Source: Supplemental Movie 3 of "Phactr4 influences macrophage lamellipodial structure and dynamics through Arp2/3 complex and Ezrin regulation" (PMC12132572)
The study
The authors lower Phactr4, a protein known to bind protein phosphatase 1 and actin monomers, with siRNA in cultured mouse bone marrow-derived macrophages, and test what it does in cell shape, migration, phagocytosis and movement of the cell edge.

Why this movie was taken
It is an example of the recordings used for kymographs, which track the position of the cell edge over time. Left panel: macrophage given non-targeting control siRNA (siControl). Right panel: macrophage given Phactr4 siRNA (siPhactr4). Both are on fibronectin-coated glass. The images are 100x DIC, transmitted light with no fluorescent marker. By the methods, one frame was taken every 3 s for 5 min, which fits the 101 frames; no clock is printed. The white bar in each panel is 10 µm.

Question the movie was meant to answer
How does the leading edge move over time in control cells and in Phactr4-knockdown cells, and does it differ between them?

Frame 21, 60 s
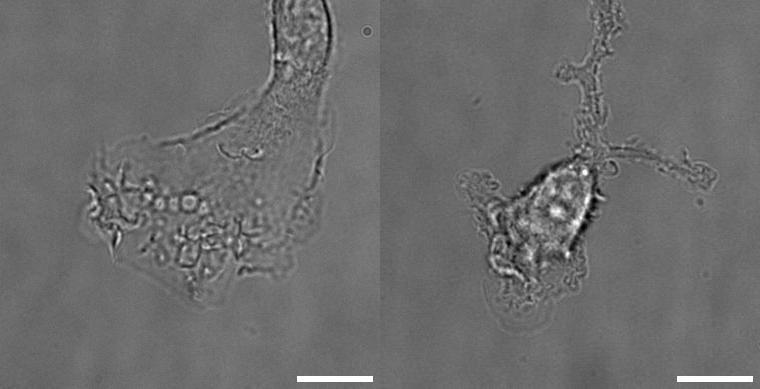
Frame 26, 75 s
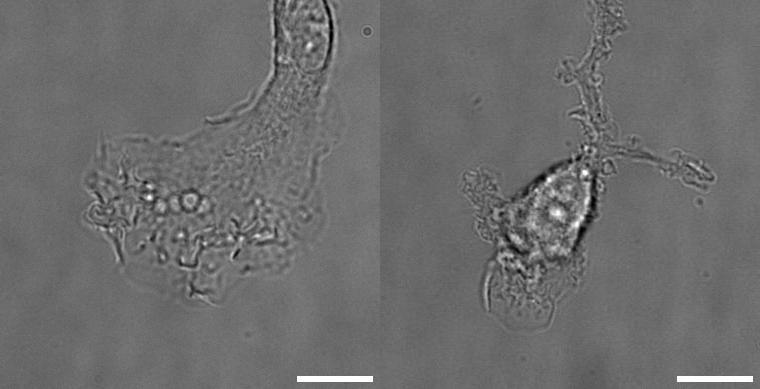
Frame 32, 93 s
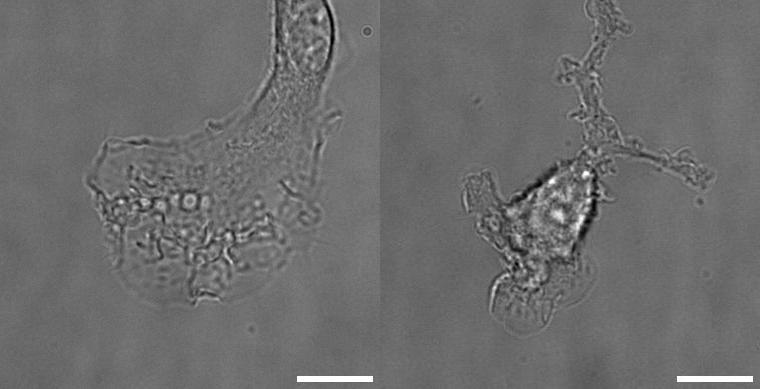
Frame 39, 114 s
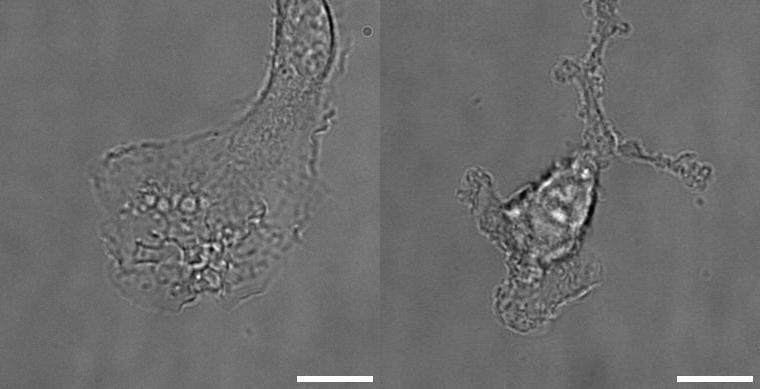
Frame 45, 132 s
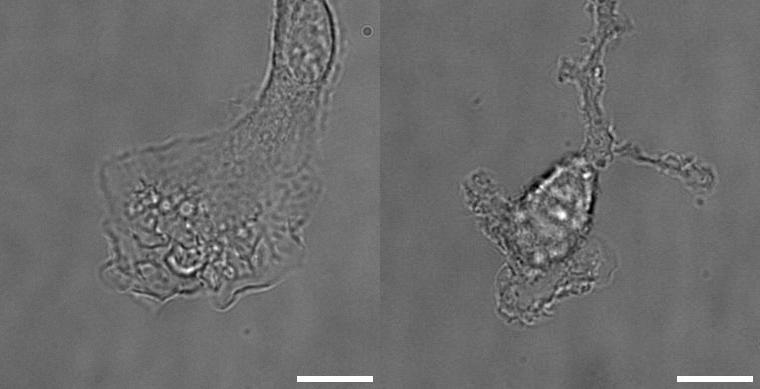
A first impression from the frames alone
Protrusion seems to travel sideways round the knockdown front, then restart where it began. The veils do not appear in random order. The thin sheet sits on the side-lobe side of the front at 60-75 s. A second opens on the other side of the front at 84-111 s, a third farther round at 120-153 s, then a lifted crescent at 156-186 s, and a small ring or bud higher on the flank at about 195-213 s. New smooth veils reappear near the starting side at about 222-240 s. Read together, active edge moves roughly 12-15 µm along the contour in about 1.5-2 min (rough estimate from the sheets). Lateral protrusion waves are known in other spreading cells; that this is one is inference. If so, the front's apparent 'slow excursion' at one point is a wave passing, and a single kymograph line would misread it.

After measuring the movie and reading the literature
One sideways protrusion sweep around a knockdown macrophage
In one of the two Phactr4-depleted macrophages examined, thin protruding sheets opened one after another around the cell front in a single sweep of about two and a half minutes, which was not seen to repeat and resembles sideways edge waves already known from other motile cells.

The tests that would make this a repeating wave came out against it: no second sweep in this cell and none detected in the other knockdown cell. What remains is one sweep in 1 of 2 knockdown cells. Within that limit, the first reader's order of veils is real, but it begins earlier than described.

At 0-30 s a very thin sheet is already out on the side-lobe side. By about 70 s it ends in a sharp right-hand margin. A new veil appears just beyond, its lower rim thickens as if folding, and further veils open nearer the flank; by 130-160 s activity is on the flank. It looks like a relay of neighbouring sheets, not a gliding bulge.

In the angle-time velocity map, protrusion over 0-150 s correlates at r = 0.84; none of 2,000 sector shuffles matched it, nor 0 of 600 when the window was free. Speed along the contour is about 0.18 um/s, over roughly 20 um, in steps.

Several results argue against a clean wave. Retraction has no order over 0-150 s; it has at 60-195 s, but that weakens once window choice is allowed (p = 0.04 or 0.15). Excursion peaks fall out of order at +20 and +40 degrees. The whole-movie index is null. In the reader's own 60-195 s window protrusion is not ordered, and after 150 s r = 0.04. A second sweep of about 0.1 um/s should have been found; a weaker one might not.

It is not shown to be a knockdown trait. The media-5 negatives lack a positive control, and the control front has an opposite-direction trend at 150-294 s on a weaker outline.

The kymograph concern is reasonable only for this cell: different angles peak at different times, though not in perfect sequence. Supplemental Figure 3A apparently shows this cell, with minute outlines shifting from the side-lobe side to the flank, and kymograph lines that miss the flank. The text read does not discuss it. Effects on the paper's pooled counts are untested.

Lateral edge waves are known; the nearest paper opened describes lateral ruffles in microglia, and another reviews travelling protrusions. New here is one example in a Phactr4-depleted macrophage. Best reading: a single lateral relay of protrusion, about 65% likely. Triggering between veils, excitable actin and any role of Phactr4 are inference; a slow pivot or chance order remain possible. Deciding needs many cells and an actin, WAVE or Rac reporter.

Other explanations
(1) Independent veils that happened to come in order: about 0.2. For: one pass, nothing ordered after 150 s, stepped advance, other cell negative. Against: 0 of 2,000 shuffles, and new veils open at the previous margin.
(2) Slow turning of the front's polarity rather than a wave: about 0.12. For: activity ends on the flank and the old side retracts; one pass cannot separate a pivot from a wave. Against: later activity is back near the bottom, and the body looks fixed by eye (not measured).
(3) Segmentation or polar-geometry artefact: about 0.03. Against: survives dropped frames and moved centres, and is visible by eye.
Separate question, a Phactr4-loss effect: about 0.1. The second knockdown cell is negative and the control has an opposite-direction trend; not testable with these numbers.

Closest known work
Nearest opened: PMC6705860 (passages), crawling microglia whose peripheral ruffles at the leading front are called essentially lateral waves and precede turns. Same: lateral edge activity in a macrophage-lineage cell. Differs: period about 6 s, no Phactr4. It cites Dobereiner et al. 2006, lateral membrane waves as a universal pattern of motile cells (not opened).
PMC3914813 (opened, a check, passages): reviews lateral waves and bulges travelling along the edge and models spread to neighbouring regions. Differs: a model, not macrophages.
Abstract only: PMC3305346, Dictyostelium curvature waves, about 35 um/min against about 11 here; PMC7380942, Rac/Rho waves; PMC11378911, Rho and ERM proteins in retraction.
Left as new: one example, in one Phactr4-depleted bone marrow-derived macrophage, of a slow veil-by-veil sweep. No new mechanism.

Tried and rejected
Whole-movie Fourier directionality index: not significant in knockdown or control. Retraction over 0-150 s: no order. First control segmentation jumped in area (16,000-41,000 px) and was discarded; the second kept a background speck near +20 deg, masked later. First injection control, on the control map, failed: it returned the opposite trend, r = -0.69; redone in the knockdown cell. The velocity patch near 50 s at about -20 deg is partly the rim being lost and refound and was tested by exclusion. Media-5: interval not printed, last frame spliced and dropped.

